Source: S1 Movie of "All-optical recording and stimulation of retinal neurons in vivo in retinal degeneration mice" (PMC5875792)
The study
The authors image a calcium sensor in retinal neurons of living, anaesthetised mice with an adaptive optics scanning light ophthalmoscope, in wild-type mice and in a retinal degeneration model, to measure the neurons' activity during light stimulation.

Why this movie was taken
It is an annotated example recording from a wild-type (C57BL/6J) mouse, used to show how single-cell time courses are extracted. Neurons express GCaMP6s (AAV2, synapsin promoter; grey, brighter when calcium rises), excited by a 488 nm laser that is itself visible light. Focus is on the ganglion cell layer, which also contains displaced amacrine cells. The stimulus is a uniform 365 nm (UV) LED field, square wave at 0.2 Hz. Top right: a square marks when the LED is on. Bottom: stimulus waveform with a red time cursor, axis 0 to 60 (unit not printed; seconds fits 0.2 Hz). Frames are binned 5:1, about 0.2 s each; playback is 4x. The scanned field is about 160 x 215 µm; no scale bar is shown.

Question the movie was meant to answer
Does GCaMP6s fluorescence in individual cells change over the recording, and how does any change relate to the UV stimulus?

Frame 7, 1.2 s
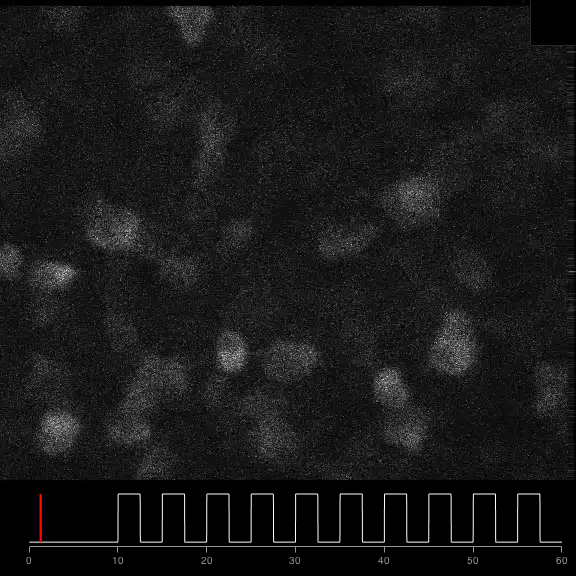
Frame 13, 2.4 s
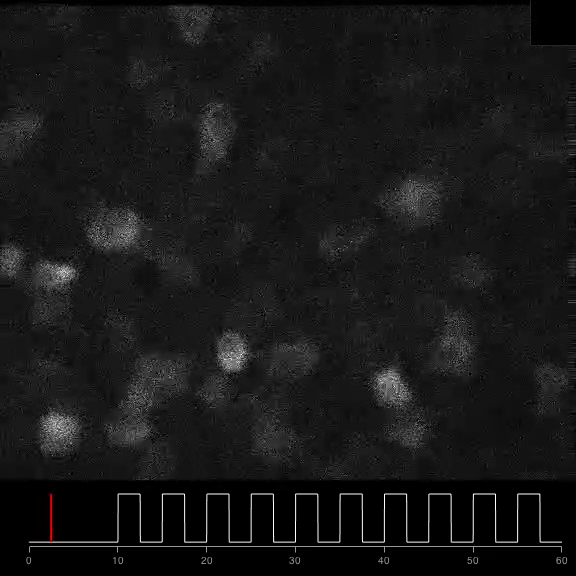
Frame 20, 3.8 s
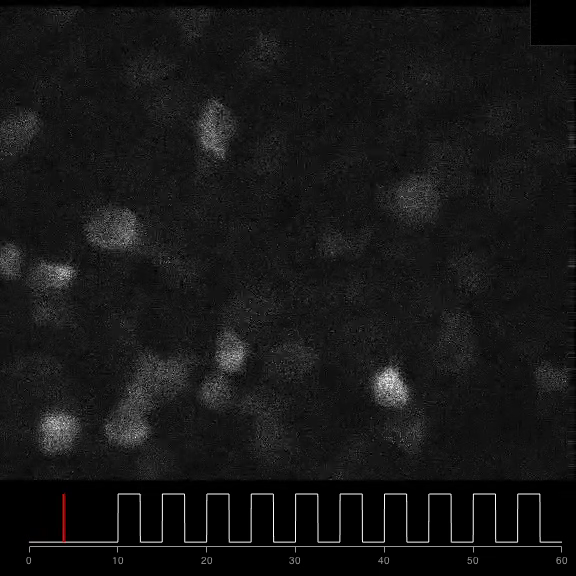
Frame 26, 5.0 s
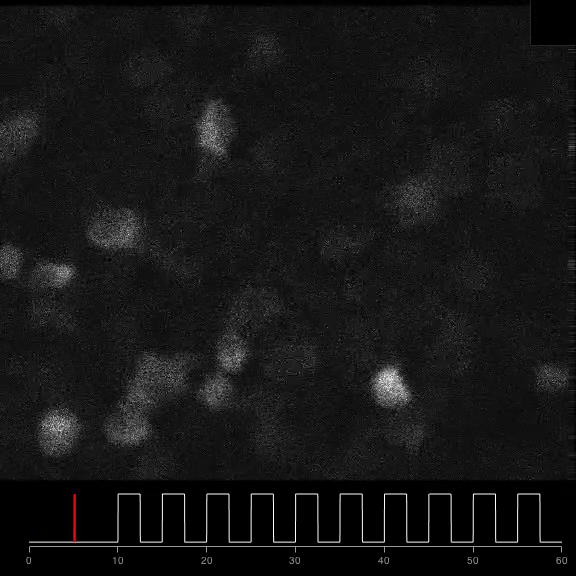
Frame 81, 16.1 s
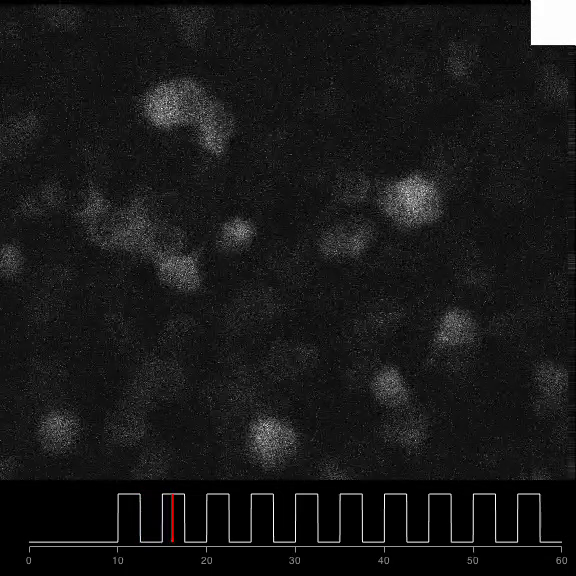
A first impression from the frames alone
The later strongest ON-like neuron misses the first-pulse burst, then climbs through the following darkness. Seen: in the kymograph this soma is near its darkest at 10-12 s. At 11.8 s its two broad neighbours and the kidney-shaped cell have clearly risen. It becomes visible by 13.6 s with the LED off, is brighter at 15.3-16.1 s, and only from about 17.5 s peaks near each LED offset. The broad neighbours, which later gain calcium in darkness, therefore responded to the first pulse before it did. GCaMP6s lag alone cannot explain this, because other cells rose under the same light within about 2 s. Inference: the cell may be held down by inhibition during the burst and then released, or its gain may switch slowly after the first UV exposure. Slow intrinsic photoreception is another possibility, although the later 5 s locking suggests synaptic drive. The order of recruitment and the change of polarity may be one circuit event.

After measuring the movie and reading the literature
Three strongest ON cells answer first flash late
In one recording from a living mouse retina, the three neurons that later respond most strongly to ultraviolet light began about two seconds late on the very first flash and kept rising after it ended, although from the second flash on they began within 0.6 seconds.

What cannot be settled comes first. There is one trial from one field, with no repeat after darkness and no drugs, so the cause is untested.

The observation holds. Cell E, the future brightest soma, stays at its minimum for most of the first UV pulse while its broad neighbours rise. It reaches 20% of its first rise at 2.2-2.6 s, against 0.6 s at pulses 2 and 3; the neighbours take 0.2-0.4 s. One correction: E starts at 12.0-12.2 s, just before the LED goes off, with 22-35% of its rise complete by 12.4 s.

E is not alone: 3 of the 3 strongest ON cells are late by 1.8-2.6 s, at every neuropil correction. A wider group is not secure. ON regions slower at pulse 1 than pulse 3 number 17 of 17 with correction but only 11 of 18 without; delays of at least 1.8 s occur in 3 of 18 uncorrected ON regions and 0 of 43 non-ON regions.

Focus change is unlikely: E's footprint is present before UV with its later shape, and drift is at most half a pixel.

The best explanation is adaptation or gain change at the first strong UV pulse. A linear estimate of drive stays above the pre-UV level in the dark after pulse 1 in all three cells, for all decay times tried, so sensor decay alone is not enough. But this does not last in two of the three, and in E the comparison depends on the decay time; I withdraw any claim of a permanent switch. Inhibition then release remains possible, though E's dip nearly disappears without neuropil subtraction. Sensor threshold may contribute: 10 of 39 low-baseline responders are also late, but 21 of 39 are not, and E's baseline is higher than theirs. Melanopsin is disfavoured by fast later onsets and by decay under 488 nm light.

The source says that an OFF neighbour's response grew in the first trial 'as the retina adapted to light onset'. Its Fig 3 traces begin 20 s into this movie (r=0.993 and 0.996), so pulses 1 and 2 are not shown. All five figures were viewed; S1-S3 Figs were unavailable. Latency control by inhibition is known ex vivo at shorter times. What is left as new is small: an unplotted first-flash delay of about 2 s in three cells.

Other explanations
1. Inhibition during the burst, then release (0.2; could be the mechanism of the above). For: other cells and neuropil burst while E is silent; inhibition and gap junctions tune latency ex vivo, depressing glycinergic synapses do so in flash trains. Against: E's dip nearly vanishes without neuropil subtraction; no drugs.
2. GCaMP6s under-reporting from low calcium (0.12). For: at factor 0.7, of 39 responders with a low corrected baseline 10 take 1.8 s or more, so low baseline and delay do co-occur. Against: 21 of the 39 take 1.0 s or less, and E's corrected baseline (23.7) is higher than theirs. It may add delay; unlikely to create 2 s in E.
3. Melanopsin in E (0.05). For: slow onset, persistence; melanopsin overlaps UV slightly. Against: 0.4-0.6 s onsets at pulses 2-3; E falls from 67 to 35 under continuous 488 nm, near melanopsin's peak; three cells share it, whereas about two M1/M2 cells per field are expected, so count alone does not exclude it.
4. Focus, motion or LED leak (below 0.03). Against: E's footprint matches its late image before UV (r 0.935 at 0-2 s) and after (0.94 at 13-15 s); drift at most 0.5 px; background rises gradually and fades within the pulse.
5. E is an OFF cell at pulse 1 (below 0.05). For: steepest estimated drive is just after LED off. Against: its rise starts before LED off at every factor.

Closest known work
Nearest: PMC5875792 (opened, source). Same cells; first-trial growth ascribed to adaptation. New here: only the first-pulse delay of E and two other strong ON cells, in the part the figure crops.
PMC6806000 (opened, passages): mouse ganglion-cell latencies depend on inhibition and gap junctions; ex vivo, 150-530 ms by calcium, no first-flash effect in the passages read.
PMC11271269 (opened, passages): depressing glycinergic inhibition sets latency in mouse ON cells; ex vivo, omitted-flash responses at 6-16 Hz.
PMC7125151 (opened, passages): same method in macaque at 0.2 Hz; notes 488 nm light probably adapts cones; no matching result in passages read.
PMC13462126 (opened, passages): ex vivo recordings start after adapting the tissue to the stimulus.
PMC7203252 (opened, passages): in vivo two-photon calcium; nothing matching seen.
PMC5108594 (abstract only): delayed suppression in ON-alpha cells.
From memory only, not found by search: ON-delayed ganglion cells; luminance-dependent polarity switching.

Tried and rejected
Rejected: drift, repeated frames, focus change, LED leak; uniqueness of E.
Dropped after checking: (a) my first class statistic, 7 recruited ON regions against 46 others, because the 7 were selected for growth; (b) a class-wide delay, because without neuropil subtraction only 11 of 18 ON regions are slower at pulse 1 than pulse 3; (c) a lasting raised dark drive, because kidL and c275 do not keep it and E's result depends on tau; (d) c455,328 as a firm fourth case.
Varied: neuropil factor 0-1, tau 1.5-4 s, fixed and fractional thresholds. The 20% measure is meaningless for cells falling or OFF at later pulses and was not used there. Ten title/abstract searches found no such first-flash delay, which is weak evidence of absence.

